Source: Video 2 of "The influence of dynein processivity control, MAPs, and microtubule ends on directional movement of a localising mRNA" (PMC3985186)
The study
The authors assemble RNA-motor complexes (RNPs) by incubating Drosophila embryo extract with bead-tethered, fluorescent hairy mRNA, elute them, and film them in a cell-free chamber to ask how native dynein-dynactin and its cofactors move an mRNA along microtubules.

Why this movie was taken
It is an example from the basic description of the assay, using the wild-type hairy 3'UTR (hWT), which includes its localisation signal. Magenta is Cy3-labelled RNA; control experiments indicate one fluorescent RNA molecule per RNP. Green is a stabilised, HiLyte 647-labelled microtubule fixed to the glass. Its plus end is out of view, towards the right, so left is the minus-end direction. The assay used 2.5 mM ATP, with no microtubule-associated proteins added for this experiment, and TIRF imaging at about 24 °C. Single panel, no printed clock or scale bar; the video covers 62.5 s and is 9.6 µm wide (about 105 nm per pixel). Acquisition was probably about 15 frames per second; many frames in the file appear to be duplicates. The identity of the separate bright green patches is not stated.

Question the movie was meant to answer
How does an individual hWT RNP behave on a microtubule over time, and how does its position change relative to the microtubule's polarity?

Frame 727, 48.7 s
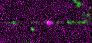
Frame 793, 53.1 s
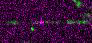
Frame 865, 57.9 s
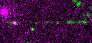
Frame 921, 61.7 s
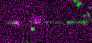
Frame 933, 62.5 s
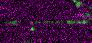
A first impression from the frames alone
Fast minus-ward sweep of about 1.8 µm in 0.7 s that constant diffusion does not explain. Seen: the RNA was followed on the axis through the sweep (54.1-54.7 s), averaging about 2.7 µm/s by my earlier tracking, with halts before and after it. A walker at the RNP's usual ~0.08 µm²/s would typically cover about 0.3 µm in that time. The speed is nearly twice that of the unidirectional hWT RNP in the companion movie (~1.4 µm/s). Inference: the complex may briefly enter a much looser sliding state, possibly biased by dynein, or local lattice properties may change its mobility. A purely diffusive event in a heavy-tailed mixture is also possible.

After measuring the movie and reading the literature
A wandering RNA particle makes one rapid sweep
One messenger-RNA particle that normally jiggles back and forth on a microtubule slid 1.8 µm toward the minus end in about two-thirds of a second, once in a minute; that is unusually fast for this particle, but one event cannot tell chance from a brief change of state.

The tests that would settle the cause cannot be run: there is no vanadate movie, and only one back-and-forth particle can be tracked. What follows concerns one sweep in one particle.

The particle wanders along a microtubule for a minute. At 54.05-54.72 s it sweeps minus-ward: in six of six decoded frames the same bright, on-axis spot moves from 41.6 to 24.2 px, 1.82 µm at 2.7 µm/s. A fixed green spot stays put. A detachment shorter than the unseen alternate frames is not excluded. A real pause follows; the reported halt beforehand is ordinary jitter.

Constant diffusion explains it poorly. The diffusion coefficient is about 0.08 µm²/s before and after, as published on average. At that value such a sweep occurs in about 1-4 tracks per ten thousand, or 0.2-0.5% if its own steps are resampled. As simply the longest run it is unremarkable, 3-5%. All these values are post hoc.

The paper lists runs of about 2 µm in both directions, with speeds above 5 µm/s, and says relatively long runs survive vanadate. Two limits apply. The vanadate plots pool everything over 500 nm. And particles differ widely in mobility: simulation shows that fast ones can supply the published maxima, while an average one, like this, typically has a longest run of 0.76 µm in 200. So the published tail shows the event class exists, but not why this particle produced it. Assuming 40 such particles, I expect 0.007-0.32 such sweeps.

A brief looser-bound state is therefore a serious rival. A persistent two-state model finds a fast state near 0.35 µm²/s lasting about half a second, but BIC does not prefer it over one state (difference +0.8), and the evidence is largely this one event. A dynein push is less likely: the speed exceeds the plotted unidirectional velocities and Video 1's runner (1.40 µm/s); drift at 1.4 µm/s plus diffusion gives P = 0.003, at 1.9 µm/s 0.05. There is no direction bias in the remaining runs; the skew is this event alone. A lattice effect is weakened by the pause inside the unlabelled gap, but only one crossing was made.

Verdict: observation confirmed; its cause cannot be told. Chance 50%, brief loose state about 30%, the rest shared. Low interest until raw 15 fps tracks of many particles, with and without vanadate, are tested for within-track outliers.

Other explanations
1. Brief looser-bound sliding state (high D, unbiased), about 30%. For: D of 0.15 would raise scan p to 0.08; the best persistent two-state fit has a fast state of about 0.35 µm²/s (step SD 0.304 µm) lasting about 0.5 s, log-likelihood +8.8 for 3 extra parameters. Against: BIC does not prefer it; the evidence rests largely on one event; D before and after is the same (permutation p = 0.36).
2. Dynein-driven run, alone or added to diffusion, about 8%. For: minus-ward, five same-sign steps. Against: faster than the plotted unidirectional run velocities, which end just below 2 µm/s, and than Video 1's runner. Steady drift plus usual diffusion gives P = 0.001 at 1.2, 0.003 at 1.4 and 0.05 at 1.9 µm/s for a single chosen window: weak, not excluded.
3. Local lattice effect, about 5%. For: the sweep crosses weakly labelled track, green near zero at x 22-30 px. Against: the RNP paused 0.67 s within that gap. One crossing: local mobility untestable.
4. Detachment and re-landing in unseen alternate frames, or omitted frames, about 7%. Against: bright, on-axis and displaced stepwise in 6 of 6 kept frames. Drift and a second RNP: not supported.

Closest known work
Nearest: PMC3985186 (source, opened). Same RNPs; runs of this length and speed exist in pooled data, both directions. Left as new: only that one RNP with average D shows such a run as an outlier within its own track (1 event).
PMC6056234 (passages opened): purified hairy RNPs are processive, static or diffusive; motile complexes can change velocity. No sub-second sweep of a diffusing RNP in the passages read.
PMC4158905 (passages opened): purified human dynein diffuses back and forth even in vanadate; no RNA.
PMC13016606 (passages opened): dynein-dynactin about 1.2 µm/s in human cells, below 2.7 µm/s.
PMC10798859 (abstract only): about 0.6 s minus-directed dynein movement in cells.

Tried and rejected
Motion blur: sweep x-widths 1.4-2.1 px lie within the usual 1.3-2.2 px, uninformative. Mobility change before versus after: none (ratio 1.04, p = 0.36). Step persistence: near zero except lag 3 (0.082 ± 0.046), 0.027 without the sweep. Direction bias in runs: none (p = 0.91); the skew is this event. Two-state mixture +4.6 log units for 2 parameters; persistent two-state model +8.8 for 3, not preferred by BIC. Position-dependent D: 8 and 3 steps in the dim bins, too few. Dim RNP in Video 1: trackers jumped. My first submission said spread between RNPs could supply the event; a check goes against that for this RNP, and I withdraw it.

